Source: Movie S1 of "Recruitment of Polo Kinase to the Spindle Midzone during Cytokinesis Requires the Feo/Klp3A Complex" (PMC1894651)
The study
The authors film GFP-tagged Polo, a conserved mitotic protein kinase, in living Drosophila S2 tissue culture cells (DMEL strain). In other movies they use RNA interference to deplete proteins needed for cytokinesis and ask whether this changes where Polo goes.

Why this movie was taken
It is the basic description of Polo::GFP in dividing cells, with no RNAi treatment described. The cells come from a line stably expressing Polo tagged with GFP at its C-terminus, under the Actin5C promoter. The single grey channel is Polo::GFP fluorescence (brighter means more tagged Polo); there is no separate marker for DNA, microtubules or membrane. According to the caption the recording runs from prophase to cytokinesis. One panel, spinning disk confocal, 100x lens, 25°C; each frame is a maximum intensity projection of ten 1-µm sections. Frames are 30 s apart, 120 frames, so about 60 min; playback 6 frames per second. No clock or scale bar is visible in the two frames checked.

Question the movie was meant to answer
Where is Polo::GFP in the cell during division, and does its location change over time?

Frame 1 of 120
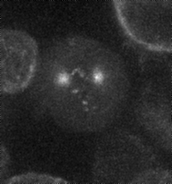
The central cell is a Drosophila S2 cell entering division, and its Polo kinase is already concentrated at a few mitotic structures. Polo phosphorylates partners at several sites, and its polo-box domain docks it onto proteins that have usually been primed by phosphorylation. In other work it helps centrosomes recruit pericentriolar material and nucleate more microtubules, supports chromosome attachment at kinetochores, and later promotes cytokinesis. The movie asks whether one kinase moves between these sites as division proceeds.

Here Polo::GFP is strongest in two large foci, almost certainly the duplicated centrosomes. Each has an intense core and a hazy surround, as expected if Polo occupies the enlarged pericentriolar material. Smaller, weaker spots and a short bent string lie between and to one side of them; these are probably centromeres or kinetochores, though without a DNA marker that is inference. The centrosomes are separated by less than half the cell's width and the spots are scattered rather than aligned, which fits prophase or early prometaphase. Nuclear envelope breakdown cannot be judged directly. A dim, diffuse pool fills the rest of the cell. Neighbouring cells lack such paired foci and show rim-like signal instead, so they are probably in interphase.

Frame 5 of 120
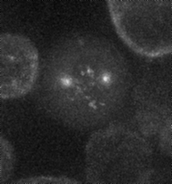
Polo is now visible at more of the probable kinetochores, while the centrosomes remain its strongest sites. Over these two minutes the few spots and the bent string give way to a dozen or so small, irregular clusters between the centrosomes and off to one side, and several of them change position and grouping from frame to frame. Kinetochores newly primed by mitotic kinases are probably docking more Polo, but spots coming apart or moving into the imaged depth would also raise the count.

This need not mean that microtubules have reached the chromosomes. In other work on Drosophila D-Mel2 cells, Polo-GFP enters the nucleus and marks centromeres or kinetochores about 15 min before the nuclear lamina dissolves [PMC5700101]. The cell may therefore still be in prophase, with the clusters shifting inside its nucleus, although early prometaphase is not excluded.

The centrosomes move only slightly farther apart, by roughly a tenth, and the clusters form no plate. Polo's haze around both centrosomes falls by about 30% while their cores fade much less, so the pericentriolar material is probably tightening or shedding Polo; a change of focus could contribute.

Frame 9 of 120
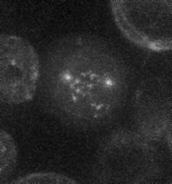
More Polo now stands out at the probable kinetochores while the chromosomes remain unaligned, so the cell is in late prophase or early prometaphase. The clusters sharpen and brighten relative to the centrosomes, and some resolve into small linked spots. Kinetochores probably offer more phosphorylated docking sites at this stage; in other work, Polo-family kinases are abundant on kinetochores before stable, tension-bearing attachment. Changes in depth or grouping could add to the effect.

The clusters move without gathering at an equator. Several now lie close to one centrosome, while another group stays well off the line between the poles, with an outlying spot beyond it. Microtubules may have begun to pull some chromosomes toward one pole, but movement within a nucleus that still has its envelope would look similar. The centrosomes barely separate further, though their axis tilts by about ten degrees, so the pair may be shifting over the nuclear surface. Polo's centrosomal haze declines by about another fifth, a little faster than the neighbouring cells fade, so the pericentriolar pool is probably still shrinking.

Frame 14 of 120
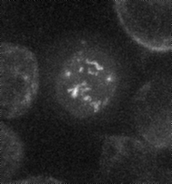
Polo's balance now shifts from centrosomes to probable kinetochores. Over two and a half minutes the clusters nearly double in brightness and merge or line up into bars and wavy strands, until the strongest outshine the centrosomes, which shrink to compact foci, lose much of their haze and now also dim in their cores. Bleaching alone cannot explain opposite changes; probably kinetochores gain docking sites while centrosomal Polo falls, although a depth shift could contribute. Each strand may be several neighbouring kinetochores or one stretched by microtubules.

Diffuse Polo also fills a rounded zone around the strands and centrosomes, which becomes sharply bounded in the last minute. A ring of dimmer cytoplasm lies outside it, so this is not the cell's own outline but most probably the nuclear region. S2 cells divide in a semi-closed way and keep membranes around the nucleus until mid or late prometaphase [PMC6003134], so an edge here does not mean the envelope is gone. Polo may be entering by import or through early openings near the centrosomes.

The strands move into two groups on either side of the pole-to-pole axis, close to the rim of this zone, leaving the space between largely clear. They could be held near the envelope or pushed outward by early microtubules. The centrosomes barely separate further and no plate forms.

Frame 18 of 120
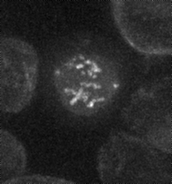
The centrosomes now move toward opposite poles, setting up a long spindle axis. Their separation grows by about 40% in two minutes, most of it after the first half-minute, and the axis tilts further. Motors pushing antiparallel microtubules apart or pulling on astral microtubules could drive this, though rotation of the pair into the imaging plane would add to the apparent distance. The centrosomes end at opposite edges of the rounded diffuse zone, which fits poles sitting on either side of a nuclear compartment that is still bounded; fainter cytoplasm lies beyond it.

Polo remains strong on the probable kinetochores while its centrosomal signal weakens, especially at one pole. The clusters keep regrouping into bars and strands, and in the last minute one strand extends into the formerly clear space near the axis. The chromosomes are therefore not simply held at the rim of the compartment. They are probably being captured and pulled, which suits prometaphase, but no metaphase plate has formed.

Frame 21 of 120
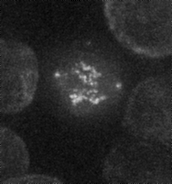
The spindle is now drawing its chromosomes toward the region midway between the poles, which suggests congression has begun. Over these 90 seconds, Polo-bearing strands that lay near one pole shift inward, and the upper group spreads across the pole-to-pole axis. Together the clusters form a broad, ragged band roughly perpendicular to that axis, still too deep and interrupted to be a metaphase plate. Microtubule capture from both poles probably drives this.

Polo's long bars give way to shorter clusters and small spots. Attached kinetochores may be separating from their neighbours or losing microtubule-induced stretch, though reorientation in the projection could look similar.

The centrosomes separate only a few percent further, so pole movement has nearly stopped. The weaker centrosome partly recovers its Polo signal, so its earlier dimming may have been partly a depth effect. The diffuse zone loses its round, sharp edge and tapers toward the poles, supporting a nuclear territory being reshaped by the spindle.

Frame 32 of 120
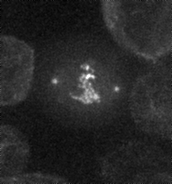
The spindle has pulled most of its chromosomes into a rough plate, so the cell is now in late prometaphase, nearing metaphase. The gap between the two chromosome groups fills, and over five and a half minutes the Polo-bearing band narrows to about two-thirds of its former depth. Most of this happens in the first three minutes, followed by slower shuffling. The poles stay the same distance apart, so the chromosomes are moving within an established spindle, probably through bipolar attachment and motor-driven congression. The spindle axis tilts by about five degrees and then turns back by slightly more.

Alignment is incomplete. At one end of the band a strand first reaches toward one pole and shortens, and another then reaches toward the opposite pole, perhaps because microtubules are pulling its kinetochores. Polo stays strong at the probable kinetochores, so alignment has not visibly displaced it, and it persists at compact centrosomes. The diffuse zone's boundary largely disappears, probably as the former nuclear pool mixes with cytoplasm; in S2 cells the nuclear membranes come apart at this late stage of prometaphase [PMC6003134].

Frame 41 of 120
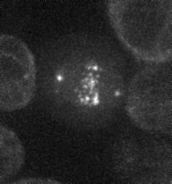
The spindle has brought the outlying chromosomes back into the band, leaving the cell at or near metaphase with no sign of anaphase. The poleward strand shortens within the first minute and a half and breaks into spots that join the rest. This suggests that its kinetochores were stretched or grouped toward one pole and then gained attachments to the other. The band does not become a thin plate: its middle even loosens slightly, as expected if chromosomes oscillate around the equator.

Polo's remaining bars and strands, including the brightest one in the upper band, also give way to many small separate spots. These are probably individual or paired kinetochores under less distorting pull, although rotation in the projection could contribute. Polo stays clearly bound there, and any modest loss with attachment is uncertain.

The poles keep nearly the same spacing while their axis tilts by about eight degrees. Polo's signal at one centrosome rises and falls repeatedly, so its current brightness need not mean new recruitment.

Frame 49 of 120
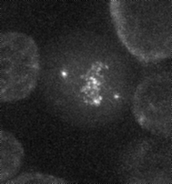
The spindle holds its chromosomes in a broad metaphase-like band and turns as a unit, with no sign of anaphase after four more minutes. The pole-to-pole axis tilts by a further eight degrees or so and the band leans the same way, staying roughly crosswise, which suggests that the kinetochores are mechanically linked to both poles. Astral microtubules pulling at the cortex could turn it. The poles lie about 5% closer in projection, which could simply be tilt in depth.

The separate group at one end of the band first forms a short bar along the spindle axis, then breaks into fainter spots that join the main band. Its kinetochores are probably settling into the array. Polo now looks more evenly spread over many small spots, but the band remains deep, so some chromosomes may still be oscillating or incompletely attached. Persistent Polo there fits a cell still waiting to enter anaphase. The weaker centrosome dims and recovers, again probably with focus.

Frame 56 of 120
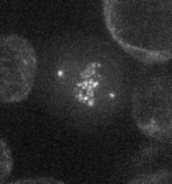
The spindle stays in a steady metaphase-like state for another three and a half minutes. Its poles keep the same spacing to within a few percent and the axis no longer turns, so the earlier rotation has paused. Forces on the two poles are probably balanced while the cell waits to enter anaphase. The kinetochores have not split into two sets moving poleward, so sister chromatids are evidently still held together.

Within the band, the kinetochores keep shuffling. The bright cluster at one end separates into distinct spots over the last minute and a half, and a short row persists near the middle. Polo's spots in that half become crisper, while those in the other half turn dimmer and hazier. A slight tilt of the band in depth could explain this contrast, so it is not good evidence that some kinetochores are losing Polo. The band is still deep, so chromosomes are probably oscillating or a few attachments remain incomplete. Polo persists at both centrosomes.

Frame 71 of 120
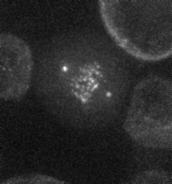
The spindle still holds the sister kinetochores in one broad array after another seven and a half minutes, so anaphase is not yet evident. Its poles draw about 10% closer, gradually over the first five minutes, then keep their spacing while the axis turns roughly six degrees in the last minute. The shortening could be tilt in depth or a real change in the balance of spindle forces; the late turn probably reflects renewed pulling on astral microtubules.

Polo's brightest kinetochore spots fade in the first few minutes and the signal becomes more even, while one centrosome stays bright. Uniform bleaching does not easily explain that. Maturing attachments may be removing some docked Polo, but focus could contribute, and a short bright row reappears on the side facing the weaker centrosome. The array also loosens and spreads along the spindle axis late on. A gap appears inside it but fills again, so this looks more like kinetochore movement than sister separation, though early anaphase cannot be excluded.

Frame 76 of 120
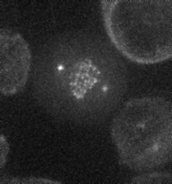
The spindle still holds its kinetochores in one array midway between the poles after another two and a half minutes, so anaphase has not begun. The late loosening I noted does not develop into two separating sets: the spots stay intermixed and the outlying ones near one end close up with the rest. That makes the early-anaphase alternative less likely. The poles keep their spacing to within about 5%. Their axis swings back by about five degrees, undoing most of the recent turn, so the spindle is rocking rather than rotating steadily; fluctuating astral pulls could do this.

Polo becomes more even across the array. The bright row facing the weaker centrosome shortens to one or two spots, which then fade in the last minute. Its kinetochores may be shedding some Polo as attachments mature, but that centrosome also blurs and dims, so part of the loss may be focus.

A neighbouring cell now shows faint Polo foci and transient linear signal inside it. They could be centrosomes or other structures coming into the imaged depth, so its cycle stage remains uncertain.

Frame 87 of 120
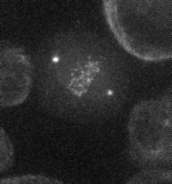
The spindle lengthens in projection by about 30% over five and a half minutes, slowly at first and fastest from about two minutes to half a minute before the end, while its axis turns some six degrees. The kinetochores stay in one array that becomes narrower along the axis, with clear space opening between it and both poles. Sister kinetochores have not visibly separated, so this is not yet evident anaphase.

Sliding of antiparallel microtubules or stronger astral pulling could push the poles apart while the chromosomes tighten into a better plate. However, a tilted spindle rotating into the imaging plane would also lengthen and show its plate more edge-on, so I favour at least some rotation. That would also suit tilt as the cause of the earlier shortening.

Polo's kinetochore spots become finer and dimmer relative to the brighter centrosome, mostly in the last two minutes. Some kinase is probably leaving as attachments mature, but focus could contribute, and Polo clearly remains at both sites.

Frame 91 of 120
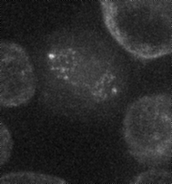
The cell enters anaphase: sister kinetochores part and move to opposite poles within about two minutes. The single array loosens in the first half-minute, spreads toward both centrosomes in the next, and resolves into two sets by the end. This bipolar split strongly supports the spots being kinetochores. The checkpoint has presumably been satisfied, letting separase cut the cohesin holding sisters together.

The kinetochores cover most of the distance to their poles, while the poles move only about 12% farther apart. Shortening of kinetochore-to-pole distance (anaphase A) therefore dominates, probably through microtubule depolymerization, with modest spindle elongation alongside it. Some kinetochores run ahead, and a few faint spots trail between the sets.

Polo travels with the kinetochores, so it remains there after sister separation, although its spots are dimmer and the weaker centrosome also fades. A faint, diffuse pool lies between the separating sets. Polo moves to the central spindle in other work, but no distinct midzone band is visible here yet.

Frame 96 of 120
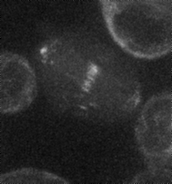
Polo now relocates from the separating kinetochores to the central spindle. As the poles move steadily apart, by nearly 50% in two and a half minutes, anaphase B overtakes the chromosome-to-pole movement that dominated earlier, probably through sliding of overlapping antiparallel microtubules. Polo first appears midway as faint fibrous haze after about a minute, becomes a broad band 30 seconds later, then resolves into streaks along the spindle axis and tightens into a brighter plate. This suggests binding to microtubule bundles whose overlaps are being focused. In other work, falling Cdk1 activity lets Polo-family kinases dock on midzone proteins such as those of the PRC1 family.

The kinetochore spots cluster at the poles and fade, while one centrosome stays bright and the other blurs. Bleaching cannot create the new band, so Polo is being recruited or redistributed. Short Polo streaks also appear near the equatorial edge of the cell, probably on peripheral bundles that could help position the furrow, though no furrow is clear yet.

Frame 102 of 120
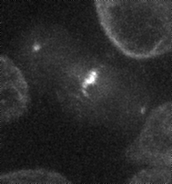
Polo consolidates on a central spindle that is being gathered together, as the cell probably prepares for or begins cytokinesis. Over three minutes Polo's midzone band brightens while its main body shortens across the axis by about a third, and its separate streaks merge into a dense cluster. The peripheral Polo streaks move steadily inward and end as a tail on that cluster. They start close to the cell edge, but the dim cytoplasm on their side hardly retreats, so a gap opens between them and the edge. A furrow pushing them in from that side therefore does not explain the movement by itself; cross-linking and sliding of peripheral bundles toward the central overlaps is at least as likely, although a furrow at another depth could be hidden in the projection. The cell narrows as it elongates, without a clear equatorial notch. In other work, midzone Polo helps activate Rho signalling that drives the furrow.

The poles separate roughly another fifth, fastest in the first minute, so anaphase B is slowing. Polo's kinetochore spots disappear within about 90 seconds, leaving compact centrosomal foci; the weaker one sharpens, then dims. Because the midzone brightens meanwhile, bleaching cannot explain the change, which fits Polo leaving kinetochores and accumulating at the midzone.

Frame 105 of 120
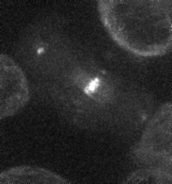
The central spindle is compacting further, with Polo gathering into a single dense plate. Over 90 seconds the peripheral tail thickens, draws in and merges with the main cluster, shortening Polo's total span across the spindle by roughly 30%, while the main body stays about the same length. The last peripheral bundles are therefore probably joining the central overlaps. The dim cytoplasm on the tail's side still extends well beyond it and even bulges at the equator, so an ingressing furrow is not visible there; bundle gathering remains the simpler reading.

The centrosomes keep the same separation in projection, so anaphase B has stalled or ended, and midzone remodelling no longer accompanies pole separation. Fainter Polo haze flanks the plate toward both poles and may mark microtubules outside the overlap.

On the side opposite the tail, where the cell edge lies closer to the plate, a faint streak becomes a small separate spot that does not move in. It could be another peripheral bundle or Polo near the cortex. One centrosome remains compact and bright while the other weakens, possibly through focus.

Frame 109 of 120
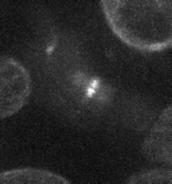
The cell now shows its first sign of constriction around the midzone, while Polo's plate probably matures as cytokinesis proceeds. The dim cytoplasmic Polo around the plate narrows by at least a tenth over two minutes while the daughter that stays in focus widens, as expected if a furrow is closing between them. The inward movement is clearer on the side where the cell edge already lay close to the plate. The membrane itself is unlabelled, so depth shifts could contribute.

The central spindle stops shortening across its width and instead thins slightly along the spindle axis. The plate keeps almost the same length but resolves into two or three bright blocks, as expected if Polo stays on the tightest microtubule overlaps while bundles regroup. It is not yet a single compact midbody. The small spot I noted near the equatorial edge fades within the first minute without visibly joining the plate. Polo's haze persists as a lobe on each side of the plate, supporting microtubules outside the overlap, though cytoplasmic Polo is also possible.

The poles draw slightly closer while their axis turns about six degrees; the plate does not follow and even tilts the other way. Centrosomes and midzone may therefore be less rigidly linked. The brighter centrosome dims and elongates, possibly from centrioles separating or from focus, and the weaker one is lost from view in the last frame.

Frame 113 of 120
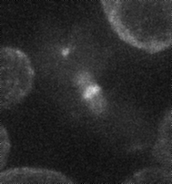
The central spindle is probably being gathered into the bridge between the daughters. The dim cytoplasm around the plate narrows by about another fifth, now also on the side that had lagged, while the in-focus daughter widens a little more, so the furrow is probably closing around the midzone. The other daughter is too dim to follow well. Polo's flanking haze turns from loose lobes into a better-defined column through the plate, most clearly in the last minute, while the plate dims and blurs. Brightening of the flanks argues against bleaching alone. Polo may be spreading along microtubules beyond the overlap as the furrow bundles them, though focus could contribute. The plate is still broad, so this is not yet a compact midbody.

The whole midzone turns by about 25 degrees, spread over the two minutes, and the brighter centrosome swings the same way, mostly at the end, while moving about 15% closer to the plate. Midzone and poles may thus be more coupled than I suggested last time; the daughters could be shifting around their bridge. Polo persists as a compact focus at that centrosome. A faint elongated spot emerges in the other daughter, far from the plate, and may be the lost centrosome returning.

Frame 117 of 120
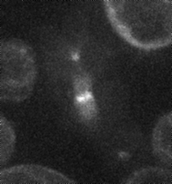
The midzone and both poles turn together, so the forming daughters are probably shifting around a shared microtubule bridge. The Polo-bearing column swings by roughly 20 degrees over two minutes, mostly in the last minute. The brighter centrosome swings the same way and moves a little closer to the plate. The faint spot in the other daughter disappears and then returns as a compact focus, which strengthens its identity as the lost centrosome and suggests that focus caused its absence. The line between the poles turns by about 11 degrees, supporting midzone-pole coupling.

Polo's plate stays blurred at first, then sharpens into two bright blocks and thins along the axis, while its width barely changes. Microtubule overlaps may be tightening, but a more edge-on view or better focus would look similar, so the dimming I noted last time need not mean lost Polo. Haze persists on both sides of the plate. No single compact midbody has formed, and completion of furrowing cannot be judged without a membrane marker.

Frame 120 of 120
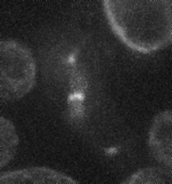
The movie ends with Polo still on a broad midzone plate and at both centrosomes, before any compact midbody forms. Over these last 90 seconds the column and plate turn by another 10 to 15 degrees, while the line between the poles barely turns. Midzone and poles are therefore only loosely coupled, a step back from my last note; the bridge can probably bend or swivel as the daughters settle. The brighter centrosome comes about 14% closer to the plate and the other about 5%, which suits daughters relaxing toward their bridge, though tilt would also shorten the distances.

Polo's two blocks merge into a more continuous bar, which dims in the last frame, too briefly to count as loss. The returned centrosome brightens, favouring focus as the cause of its earlier absence.

Overall, Polo's location does change: from centrosomes and probable kinetochores to the central spindle in anaphase, with some retained at centrosomes. Abscission is not seen.

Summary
Polo is a mitotic kinase that docks onto successive structures, probably as its phosphorylated binding sites change. At 0 min Polo::GFP is concentrated at two centrosomes, with weaker spots at probable kinetochores, probably while the cell is still in prophase. By about 6.5 min the kinetochore signal is stronger, the centrosomes have become compact, and diffuse Polo fills a rounded, bounded zone that is most probably the nuclear region. The poles move apart by 8.5 min, and the spindle then gathers its chromosomes into a rough plate by about 15.5 min, as the zone's boundary disappears. A broad metaphase-like array persists, shuffling and rocking, until about 43 min, while Polo's kinetochore spots become more even and later dimmer.

Anaphase starts at about 43.5 min, and sister kinetochores form two sets by 45 min. Polo travels with them, then appears on midzone microtubules from about 46 min as the poles separate further. Its kinetochore spots are lost by about 49 min. The midzone signal condenses by 52 min and gains flanking haze, and the dim cytoplasm around it narrows between 52 and 56 min, which suggests a closing furrow. At 59.5 min a broad plate and both centrosomal foci remain. Abscission is not seen.

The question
The movie answers the question clearly for the main pattern. Polo::GFP changes location, from centrosomes and kinetochores to the central spindle, and stays detectable at centrosomes apart from intermittent loss of one focus. Frame 1 shows the centrosomes, frames 14–87 the kinetochores, frames 87–91 their bipolar separation, and frames 94–102 midzone recruitment with kinetochore loss. Frames 102–120 show the midzone plate.

It answers only partly for cytokinesis: constriction shows only as narrowing of the dim cytoplasmic Polo signal, one daughter is too dim to follow, and no compact midbody forms. Nuclear, kinetochore and midzone identities rest on position and movement, without other markers. One cell with overexpressed tag cannot show typical timing, what causes the change, or whether the same molecules move between sites.

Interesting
1. Centrosomes lose their Polo haze from the first frames, whereas kinetochores brighten mainly from about 5 min, as the nuclear zone fills with Polo. Because the loss starts first, a direct handover between the two sites is not needed; centrosomal release and nuclear entry may be separate steps. The order is fairly certain, though focus could contribute; the cause is not. Measure summed, bleach-corrected intensity in full z-stacks with a nuclear envelope marker, and photoactivate centrosomal Polo to see whether it reaches kinetochores.

2. Peripheral Polo streaks move inward mainly from one side at 47.5–52 min and merge with the central cluster, while the cytoplasm beyond them hardly retreats. A control recording from the same study also shows streaks on the side that furrows later. Peripheral bundles may therefore be drawn in by cross-linking or sliding rather than swept in by the furrow. I am moderately sure of the inward movement, less of the cause. Co-image tubulin, membrane and myosin, and repeat with Rho or myosin depleted.

3. The late centrosomal foci are elongated, one at about 54 min and both to some degree in the last frame. Centrioles may be disengaging, with Polo on each. My confidence is low, because movement or focus could elongate a focus. Image with centriole markers at higher resolution.

